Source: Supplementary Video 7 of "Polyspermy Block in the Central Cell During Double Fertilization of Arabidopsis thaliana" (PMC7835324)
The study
The authors film fertilization live in ovules on pollen germination medium (semi-in vivo assay). They ask how sperm cells are shared between the two female gametes, the egg cell and the central cell, either after laser damage to a female gamete or when one pollen tube brings more than the usual two sperm cells.

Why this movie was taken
It is one of the excess-sperm experiments. The pollen comes from a CRISPR tetraspore mutant (tes cri), whose grains can carry more than one pair of sperm cells; here the tube carries four. Sperm nuclei carry HTR10-Clover (green). Nuclei of the female gametophyte are magenta (tdTomato, apparently H2B-tdTomato). Single panel; each frame is a maximum-intensity projection of seven to nine spinning-disc confocal planes 3 µm apart, taken every 5 min. The printed clock runs from -20 to 110 min; 0 is the last frame before pollen tube discharge. Scale bar 20 µm. Arrowheads added by the authors mark some sperm nuclei.

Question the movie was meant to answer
When four sperm cells are delivered to one ovule, where does each sperm nucleus go, and when?

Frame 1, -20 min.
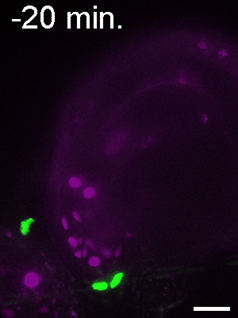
This is an Arabidopsis ovule about to be fertilized. Its embryo sac normally holds an egg cell, a large central cell and two synergids near the micropyle, the opening through which the pollen tube enters. Synergids attract the tube. In work on normal fertilization, the tube bursts into one synergid and releases two non-motile sperm cells at the egg-central cell boundary; one fuses with each gamete, then female actin carries each sperm nucleus to its partner nucleus. The tes cri tube brings four sperm, testing whether either gamete accepts more than one and where the surplus goes.

Discharge is still 20 minutes away. HTR10-Clover, a sperm-specific histone H3, marks two compact, elongated bodies just outside the micropylar end, so these sperm nuclei are probably still inside the tube. A third, irregular Clover-positive mass lies beside the ovule; it may be clustered sperm nuclei trailing in the same tube or material from another one, so four nuclei cannot yet be counted. Inside the ovule, the two round, bright tdTomato nuclei lying side by side are probably those of the synergids. The larger, hazy tdTomato body about 30 µm deeper, inside the curved sac, is probably the central cell nucleus; the egg nucleus, expected between them, cannot be picked out. The round nucleus nearest the micropyle lies too far out for the egg apparatus and probably belongs to surrounding ovule tissue. No Clover signal has entered the embryo sac.

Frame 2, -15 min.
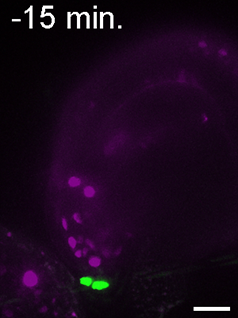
The pollen tube is still carrying its sperm outside the embryo sac, and discharge has not begun. The two Clover-positive bodies have moved about 8-10 µm across the outside of the micropylar end in single file, away from where the body tilted toward the ovule had been pointing; that body now lies where its partner was. This is therefore probably a step back along the tube. It fits cargo shuttled in both directions: in growing Arabidopsis tubes, sperm cells cannot swim and move in alternating forward and backward runs, with the forward runs longer and faster (PMC7921805).

The irregular Clover mass beside the ovule is no longer visible. The pair has not obviously grown, so the mass probably left the imaged depth and may belong to another tube; its role as trailing sperm in this one is now less likely. Each remaining body is large enough that it may contain more than one closely packed nucleus, so four still cannot be counted. The female gametophyte nuclei hold their positions, showing no visible response yet.

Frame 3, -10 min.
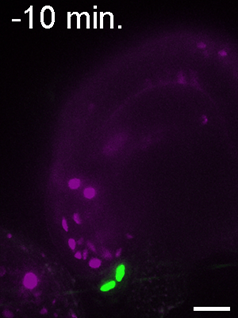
The tube is again delivering its cargo forward, and its path now bends along the ovule's micropylar end. Both Clover-positive bodies reversed their previous course and moved about 13 µm, regaining the lost ground and carrying the leader 4-5 µm past its position at -20 minutes. The leader has turned toward the ovule while the follower still lies along the earlier course. Keeping their order and close spacing through a reversal and around a bend fits sperm cells held together in a curved tube and moved as a unit, not drifting freely. The rear body is slim and elongated, perhaps stretched or squeezed along the tube, or simply seen at a new angle. No separate extra nuclei have resolved, so each body may still hold a close pair.

The tdTomato nuclei of the ovule show no response to the cargo's approach.

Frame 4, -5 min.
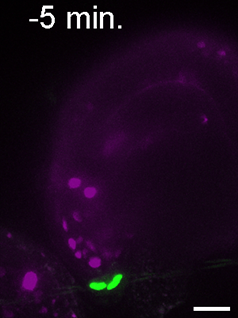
The pollen tube has not yet discharged, and its sperm cargo has slipped back along the tube instead of advancing. Both Clover-positive bodies shifted about 5-6 µm in the same direction, away from the bend the leader had entered, and lie within about 1.5 µm of where they were at -20 minutes. The ovule's tdTomato nuclei held still, so ovule drift cannot explain this. This second retreat makes the transport a shuttle along one fixed path, with almost no net progress so far. The bodies kept their order and close contact, which fits a linked unit moved to and fro inside a tube. In other work, such sperm movement has been modelled as opposing teams of kinesins pulling on the microtubule cage around the sperm (PMC7921805); cytoplasmic flow is another possibility, and these markers cannot separate them.

The outlines are now informative: the leader is longer and slightly waisted, and the follower has a shallow notch. At roughly 9-11 µm long, each could hold two sperm nuclei end to end, strengthening the case for four, though none has separated. No Clover has entered the embryo sac.

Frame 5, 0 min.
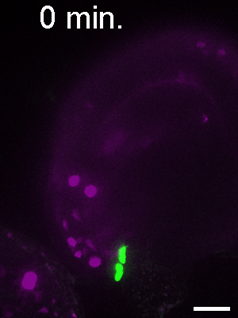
The pollen tube is carrying its sperm toward the embryo sac again, in the last frame before it bursts. Both Clover-positive bodies moved about 14-15 µm, the largest step so far, and swung from lying across the micropylar end to pointing into the ovule, with the leader still ahead. After two retreats the cargo has now left the stretch it had been shuttling along. The tube has probably turned into the micropyle, though its wall and tip are not visible and the projection hides depth.

The follower is now clearly two-lobed, and the leader remains about 10 µm long with an uneven edge. This favours two sperm nuclei per body, four in all, although only the follower shows a clear division. Their close contact indicates the cargo is still confined and has not been released.

The leader is still roughly 40 µm from the nearer presumed synergid nucleus, and neither synergid nucleus has visibly responded. The next displacement should therefore be driven by discharge.

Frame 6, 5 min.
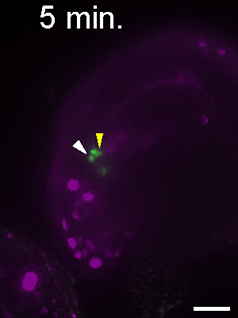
The pollen tube has burst and its sperm are inside the embryo sac. Clover-positive nuclei now lie about 60 µm beyond their previous position, roughly four times the largest pre-discharge step. In other work released sperm reach the egg in about 9 seconds (PMC9909283); here the surge is only bracketed within five minutes. The cargo has come apart: I count up to four small foci, three clustered at the arrowheads and a fainter one about 10 µm back toward the micropyle, supporting four sperm. Their dimness probably reflects depth in the ovule, not histone loss.

The sperm passed both round tdTomato nuclei and stopped between them and the hazy central cell nucleus, where the egg-central cell boundary is expected; this strengthens the synergid label for the round pair. Both round nuclei shifted 2-4 µm toward the micropyle, and the hazy nucleus about 2-3 µm the same way, while nuclei near the micropyle barely moved. The round nucleus nearer the sperm's entry side also lost about 40% of its visible area, fitting collapse of the receptive synergid; its partner kept its size. Fusion is not yet visible.

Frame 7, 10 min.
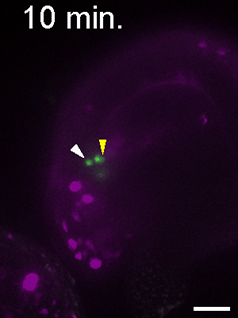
The sperm are probably lodged between the egg and central cell, with the discharge surge spent. In normal fertilization, sperm fuse with both gametes about 7 minutes after discharge (PMC9909283), so plasma membrane fusion could be happening within this slow interval. If the foci are matched by order, the Clover-positive nuclei have slipped only about 3-4 µm back toward the micropyle. The two brightest have drawn slightly apart, from roughly 4 to 5 µm, so the group is loosening as well as shifting together. The presumed synergid nuclei moved about 1 µm the same way and the hazy central cell nucleus about 2 µm, so much of this may be passive recoil as the receptive synergid collapses; directed nuclear migration cannot be inferred.

The nucleus nearer the central part of the sac keeps a faint shoulder, probably a third nucleus pressed against it. The fainter signal behind has become diffuse, so my count of four is less secure: it could be a deeper sperm nucleus or discharged tube material. No Clover clearly merges with a tdTomato nucleus, and membrane fusion cannot be seen with these markers.

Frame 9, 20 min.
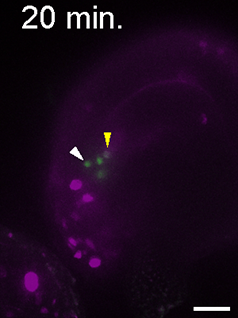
One sperm nucleus has probably begun its directed journey to the central cell nucleus. The nucleus at the central-cell side, until now only a shoulder on its neighbour, has moved about 3-4 µm deeper into the sac, apparently faster in the first five minutes than in the second, and now touches the micropylar edge of the hazy tdTomato signal. Its two bright neighbours shifted just 1-2 µm in other directions, so passive recoil cannot explain its path. In other work, female actin carries the sperm nucleus to its partner after plasma membrane fusion, so that fusion has probably already happened, although these markers cannot show it.

This nucleus has also become paler, with its Clover now mixed with tdTomato. That may mean early contact with the central cell nucleus and loosening chromatin, but overlap in projection is possible.

The two bright nuclei are now about 7 µm apart, without a clear destination. The fainter focus has stayed in place rather than dispersing, so a count of four is secure again, and the fourth sperm seems stationary.

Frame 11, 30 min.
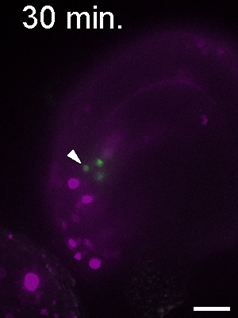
The central cell has probably taken one sperm nucleus into karyogamy. The pale nucleus lost its compact outline by 25 minutes and is now a diffuse Clover smear at the micropylar end of the hazy tdTomato signal, with little further travel. That fits arrival, with sperm chromatin loosening and its HTR10-Clover diluting, although projection overlap or defocus could also dim it.

A second sperm nucleus, the arrowed one, has moved about 2.3 µm toward the micropyle, mostly in the first five minutes. Its bright neighbour shifted about 1 µm the same way, close to the ovule's slight drift, so roughly 1.5 µm remains that may be selective transport in the egg. Its path leads toward the presumed synergid pair, closing from roughly 13 to 11 µm on the deeper one. In a companion tes cri ovule, one sperm nucleus likewise settles beside such a pair while others go deeper, so an unseen egg nucleus probably lies here.

The bright and faint sperm nuclei remain nearly stationary and Clover-positive. They may be surplus that has not fused, but delayed fusion remains possible.

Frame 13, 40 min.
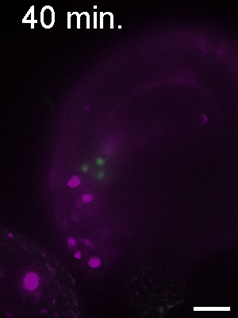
Migration of the arrowed sperm nucleus has nearly stalled, leaving it beside the presumed egg region without visible contact with a round tdTomato nucleus. After allowing for ovule drift, it moved less than 1 µm and remains a compact focus, only slightly broader and dimmer. If it is already inside the egg, it may have come close to an egg nucleus too dim to see here; a pause before fusion would look the same. The deeper presumed synergid nucleus became a tilted oval, as it had also been before discharge, so this is no clear response to the sperm, and its outline change accounts for part of the gap narrowing from 11 to about 10 µm.

The bright sperm nucleus has become dimmer and broader without moving, mainly in the last five minutes. Chromatin loosening after fusion is possible, but a focus shift would look similar, so I cannot yet call it surplus or fused. The faint nucleus has also stayed put.

At the presumed central cell nucleus, the pale Clover haze has weakened and spread without travelling clearly deeper, consistent with sperm chromatin dispersing within it.

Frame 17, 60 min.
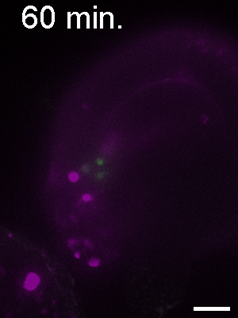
The arrowed sperm nucleus is probably decondensing, the best sign so far of a second fertilization, likely of the egg. Its Clover focus was broadening by 45-50 minutes, then roughly halved in peak between 50 and 55, and is now a broad haze that stayed in place. The whole field lost some focus at 55, as nuclei near the micropyle and the other two sperm dimmed too, but the bright neighbour kept its narrow outline while the arrowed nucleus spread, so bleaching or defocus alone is unlikely. In other work, sperm chromatin loosens like this after it joins the female nucleus, and HTR10 is later removed from it.

The deeper presumed synergid nucleus became round again and shifted about 2.5 µm farther into the sac, leaving about 8 µm to the sperm without contact. Its partner stayed in place; because the shift coincides with the focus change, it is weak evidence for real movement. The egg nucleus may be a dimmer one beneath the haze.

Clover at the presumed central cell nucleus is now barely detectable, fitting dilution or loss after karyogamy. The bright sperm nucleus's earlier broadening did not last, so decondensation there is unsupported. It and the faint one have not moved, and are probably the surplus pair.

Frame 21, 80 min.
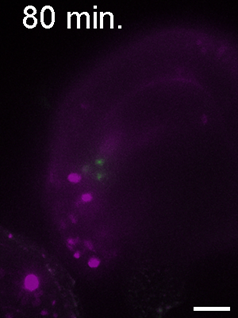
The two presumed fertilizations are holding, while the other two sperm nuclei remain condensed and unmoved, as expected for surplus sperm that have not fused. The arrowed sperm nucleus is still a weak, broad Clover haze in the same place, so its loosening looks sustained; in work on normal zygotes, paternal HTR10 persists before being actively removed. The bright sperm nucleus is still a small focus, and the previously faint fourth one has sharpened into a compact point. It brightened and narrowed over the interval while nuclei near the micropyle also regained brightness, so returning focus is a likelier cause than chromatin change. These two remain about 8 µm apart, and neither approaches a tdTomato nucleus. Failure to fuse cannot be confirmed without a membrane marker.

No compact Clover focus has reappeared at the presumed central cell nucleus.

The deeper presumed synergid nucleus became oval again without nearing the arrowed sperm. Nuclei outside the sac also changed outline, so its shape changes are poor evidence of a response to the sperm.

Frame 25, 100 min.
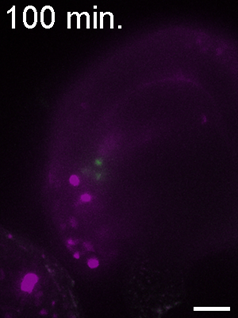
Four sperm, two apparent fates, and nothing visible changes that split over these 20 minutes. The bright sperm nucleus is still a compact Clover focus within about 0.5 µm of its earlier place, with no approach to a tdTomato nucleus. A sperm nucleus left outside both gametes should behave this way, lacking both female actin transport and the factors that loosen sperm chromatin.

The fourth nucleus also stayed put but now looks weaker and less compact, while its bright neighbour has recovered from a dip at 95 minutes. Late decondensation is possible, but its earlier flicker makes focus just as likely, so its surplus status is less certain than its neighbour's. The arrowed sperm's haze persists faintly, consistent with a retained paternal HTR10 pool.

The deeper presumed synergid nucleus became round again and slipped about 1 µm toward the micropyle, away from the sperm, so it shows no sign of pairing with a sperm nucleus.

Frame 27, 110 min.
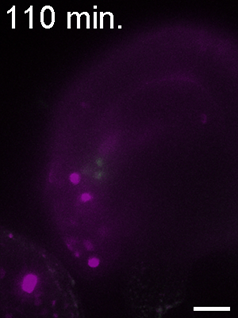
The split among the four sperm ends unchanged: no further sperm nucleus travels to a female nucleus. The two surplus candidates stay within about 0.5 µm of their places, no more than the ovule's own drift, and about 7 µm apart. The brighter one fades stepwise until it matches its neighbour, but both remain distinct foci. Late chromatin loosening is possible. However, this nucleus has dipped and recovered before, and small tdTomato bodies near the micropyle fade over the same interval, so a focus shift is at least as likely.

The arrowed sperm's Clover haze is barely visible but still in place, and no Clover focus returns at the presumed central cell nucleus. The simplest reading is one sperm nucleus per gamete, the central cell's arriving by about 25-30 minutes and the egg's loosening by about 50-60, with two left over. The egg nucleus was never clearly identified and plasma membranes are unmarked, so the egg's fertilization and the surplus pair's failure to fuse remain inferences.

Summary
In normal double fertilization, a pollen tube bursts in the receptive synergid and leaves two sperm between egg and central cell. Each gamete fuses with one, and female actin draws its nucleus inward. Here the tes cri tube carried two bodies, probably two sperm nuclei each, shuttling them along the micropylar end from -20 to 0 min: back, forward, back, then forward into the micropyle. Discharge between 0 and 5 min threw them about 60 µm into the embryo sac, where up to four Clover foci appeared; four were secure by 20 min. The synergid nuclei and the hazy, presumed central cell nucleus shifted 2-4 µm toward the micropyle at discharge. One sperm nucleus moved to that hazy nucleus from about 10 min and became diffuse there by 25-30. The arrowed nucleus shifted slightly toward the micropyle between 20 and 30 min, then became a broad haze by 55-60, probably inside the egg. The other two stayed nearly still and remained distinct foci at 110 min.

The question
The movie answers this partly. One sperm nucleus goes to the presumed central cell nucleus, moving at 10-20 min and losing its compact outline by 25-30. A second probably enters the egg, shifting slightly at 20-30 min, broadening from about 45 and loosened by 55-60. The remaining two stay about 7-8 µm apart near the discharge site through 110 min, with no visible delivery to a female nucleus. The frames at 5, 20, 30, 60 and 110 min show this best. Apparently each gamete accepts one sperm, leaving a surplus pair. This is not a rule: in the companion tes cri movie, three sperm nuclei appear to go to the central cell side and one toward the egg. The published video legend names the destinations of the two arrowed nuclei the other way round; their movement and the position of the hazy nucleus favour the reading here. The egg nucleus was never identified, membranes are unmarked and the foci are dim, so egg fertilization and non-fusion remain inferred.

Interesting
1. The sperm cargo backed up twice, 8-10 µm at -15 and 5-6 µm at -5 min, before its largest advance. Alternating runs are known in growing tubes and have been modelled as kinesins competing on the sperm's microtubule cage (PMC7921805). The reversals are clear, their cause here unknown. Labelling tube membrane, actin and microtubules, with faster imaging, would show whether the tip paused or motors reversed.

2. One presumed synergid nucleus lost about 40% of its visible area at discharge, yet both remain visible at 110 min. The smaller nucleus may belong to the receptive synergid, its chromatin outlasting cell collapse. The deeper one shifted about 2.5 µm farther in between 50 and 60 min, during a focus change, and altered its shape repeatedly, as nuclei outside the sac did. Confidence is moderate for the shrinkage and low for the movement. Synergid- and egg-specific nuclear markers with a membrane reporter would settle identity.

3. Sperm chromatin loosened at the presumed central cell about 25-30 min before the presumed egg. In the companion two-sperm ovule the deeper sperm nucleus also fades first. This could reflect earlier fusion, faster transport or faster chromatin remodelling. The order is moderately sure, the cause open. A sperm membrane marker alongside HTR10-Clover and egg and central cell nuclear markers, in many ovules, would separate these.

